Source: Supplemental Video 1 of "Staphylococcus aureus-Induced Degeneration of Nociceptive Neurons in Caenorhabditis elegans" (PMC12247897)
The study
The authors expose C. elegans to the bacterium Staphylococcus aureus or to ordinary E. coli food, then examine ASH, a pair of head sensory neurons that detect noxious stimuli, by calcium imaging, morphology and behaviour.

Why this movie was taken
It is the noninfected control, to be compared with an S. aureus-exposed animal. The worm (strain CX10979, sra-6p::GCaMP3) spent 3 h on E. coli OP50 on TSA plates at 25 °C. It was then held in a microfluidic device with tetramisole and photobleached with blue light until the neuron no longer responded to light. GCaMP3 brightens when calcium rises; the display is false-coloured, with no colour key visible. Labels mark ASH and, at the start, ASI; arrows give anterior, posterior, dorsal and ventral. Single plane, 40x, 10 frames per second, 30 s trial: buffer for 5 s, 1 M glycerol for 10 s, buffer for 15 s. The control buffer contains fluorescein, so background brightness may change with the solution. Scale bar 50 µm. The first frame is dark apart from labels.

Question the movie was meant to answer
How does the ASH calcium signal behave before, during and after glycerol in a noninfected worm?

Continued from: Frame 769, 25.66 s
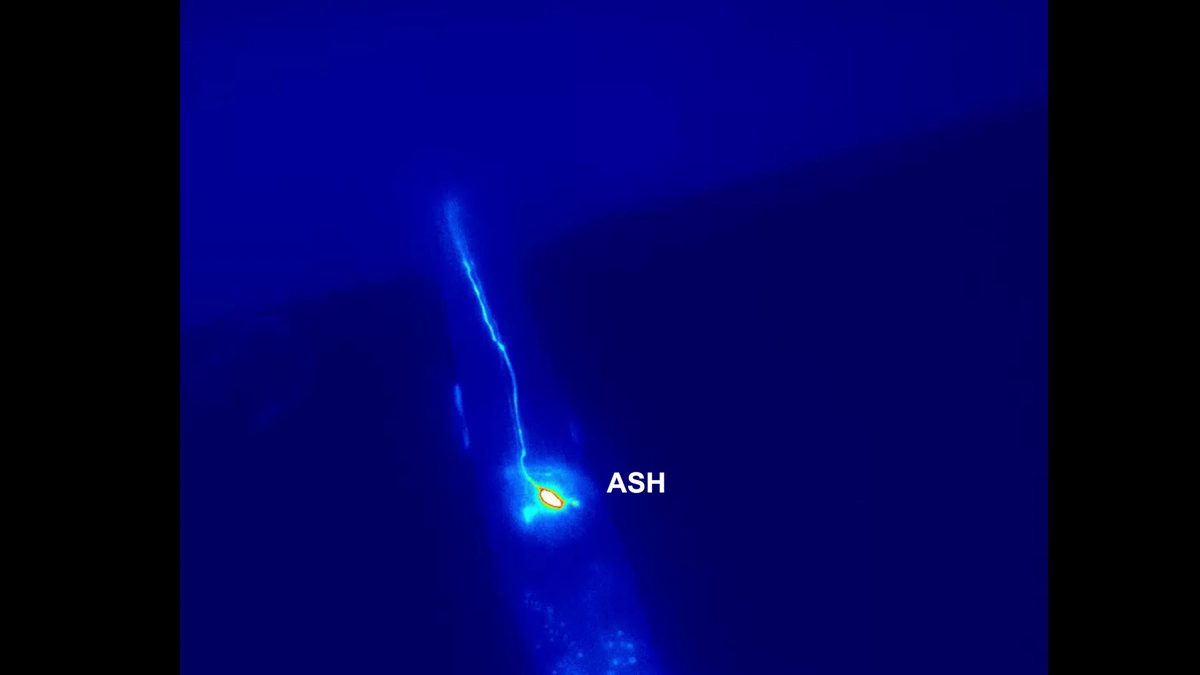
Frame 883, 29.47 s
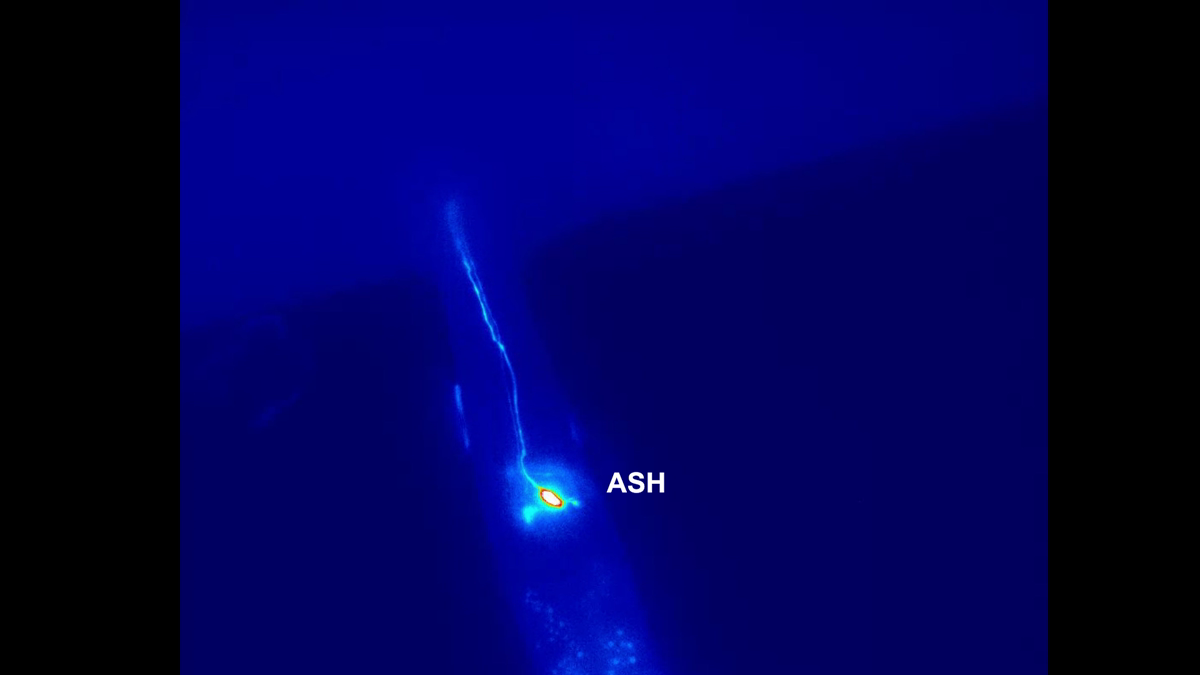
ASH is still recovering as the trial ends, about 14 s after buffer first swept its nose, and its calcium has not returned to rest. The dendrite fades gradually along its whole length, at about a third of the fractional pace seen in the seconds after recovery began, and still stands clearly above its pre-glycerol signal. The start of the axon and the glow around the soma weaken, and the soma's clipped core loses over a quarter of its area. That core was within the display range before glycerol, so the cell body remains above its own baseline.

ASI and the process beside ASH's dendrite keep their raised signal, so the two cells remain out of step: ASH is still falling while ASI stays up.

No plateau or second rise appears in ASH, which favours continuing calcium removal with little new entry. Pumps and exchangers are probably clearing a large load slowly, though weak lingering depolarisation could prolong the tail. Bleaching may add a little, but the gut granules stay steady.

Overall, this uninfected ASH was quiet in buffer, responded 0.3–0.4 s after glycerol arrived, stayed high with a slight sag throughout exposure, began to fall about 3 s after washout and recovered only partly, with no separate response to glycerol removal visible. One animal cannot show how typical this is.

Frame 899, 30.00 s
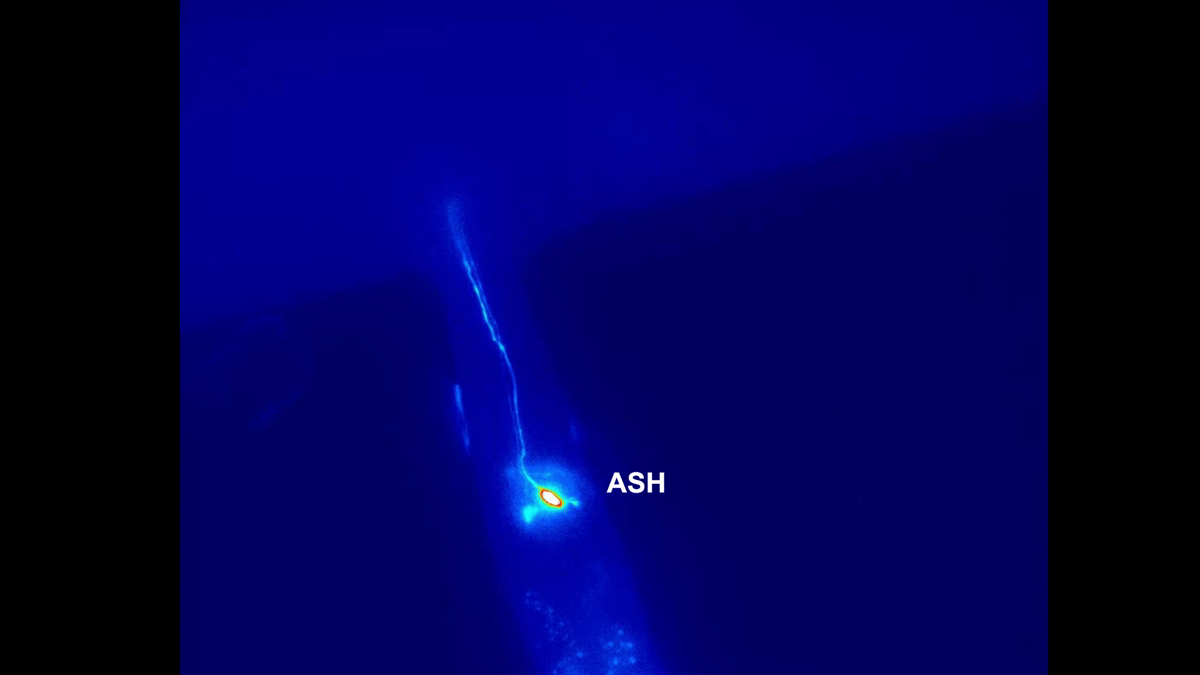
ASH is still fading slowly as the movie ends, with its calcium above its pre-glycerol level about 14.6 s after buffer first swept the nose. The change over this last half second is too small to see by eye, but the dendrite and soma keep dimming at about the pace of the preceding seconds, and the dendrite ends at roughly one and a half times its resting brightness on the display scale. The soma's core remains beyond the display range, although it was within range at rest. The nose stays in an even buffer glow.

This continued decline fits slow calcium removal and gives no sign that ASH has settled at a new, raised steady level, though half a second is a weak test. ASI stays near its raised level, so its signal outlasts most of ASH's recovery.

Whether ASH returns fully to rest would need a longer recording, and the soma's peak and decay would need unclipped intensities before comparison with an S. aureus-exposed animal.

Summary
ASH detects noxious stimuli through a ciliated ending at the nose. In other work, high osmolarity depolarises the cilium through an OSM-9/OCR-2-dependent pathway, and voltage-gated channels then admit calcium. Here, ASH was quiet in buffer from 0.20 s. Glycerol displaced the fluorescent buffer at the nose at about 5.5–5.6 s, later than scheduled. ASH's soma and the nerve-ring band began to brighten at about 5.95 s, the start of the axon just after, and the dendrite clearly only from about 6.5 s. Part of the soma passed the display range from about 7.15 s. Calcium peaked near 10–11 s and then stayed high with a slow sag until buffer swept the nose at about 15.35 s, probably because ciliary drive kept entry close to removal. The signal held for about 3 s more, then fell from about 18.1–18.9 s, steeply at first and more slowly later. From about 20.6 s ASI brightened while ASH faded. At 30.00 s ASH's dendrite was still about one and a half times its resting brightness on the display scale and the soma was still clipped, so recovery was incomplete. Gut granules and head position stayed steady, arguing against illumination or drift.

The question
This uninfected ASH rests quietly before glycerol (0.20–5.81 s), responds strongly within 0.3–0.4 s of glycerol reaching the nose, and sustains its calcium throughout exposure with a slight sag (11.43–15.17 s). After washout it holds for about 3 s and then declines, without returning to baseline by 30.00 s. No separate rise on glycerol removal is visible in ASH. The movie answers the timing and direction of the response clearly, but its size and decay only partly. Soma clipping hides the peak, early decay and any small removal response, the false-colour display is not a calibrated intensity scale, and bleaching was not measured independently. It is one control animal, so it says nothing about the effect of *S. aureus* or about typical variation.

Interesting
1. ASI's body and a process beside ASH's dendrite, probably ASI's own, brighten from about 20.6–23 s onward while ASH and its glare fade. ASI therefore probably gains calcium after washout. In other work active ASH inhibits ASI's response to food signals (PMC5931959), so this could be release from inhibition, or a direct ASI response to the solution change. Confidence is moderate that ASI rises, low on the cause. Test by expressing GCaMP in ASI alone, then with ASH silenced.

2. The nerve-ring band and soma rise about 0.3–0.6 s before the dendrite, although the stimulus acts at the dendrite's tip. Depolarisation may pass along the dendrite with little calcium entry and first open channels in the soma and axon. Confidence is moderate for the order, low for the mechanism, since the partner ASH may add to the nerve-ring signal. Test with faster, unclipped imaging of each compartment, a voltage sensor, and *egl-19* reduction-of-function animals.

3. ASH's fall begins about 3 s after buffer reaches the nose, too late for sensor decay alone. Residual glycerol in the amphid pore, a weak response to removal, or a near-saturated sensor could each hold the signal up. Confidence is moderate for the delay, low for the cause. Test with shorter and weaker glycerol pulses and a lower-affinity sensor.

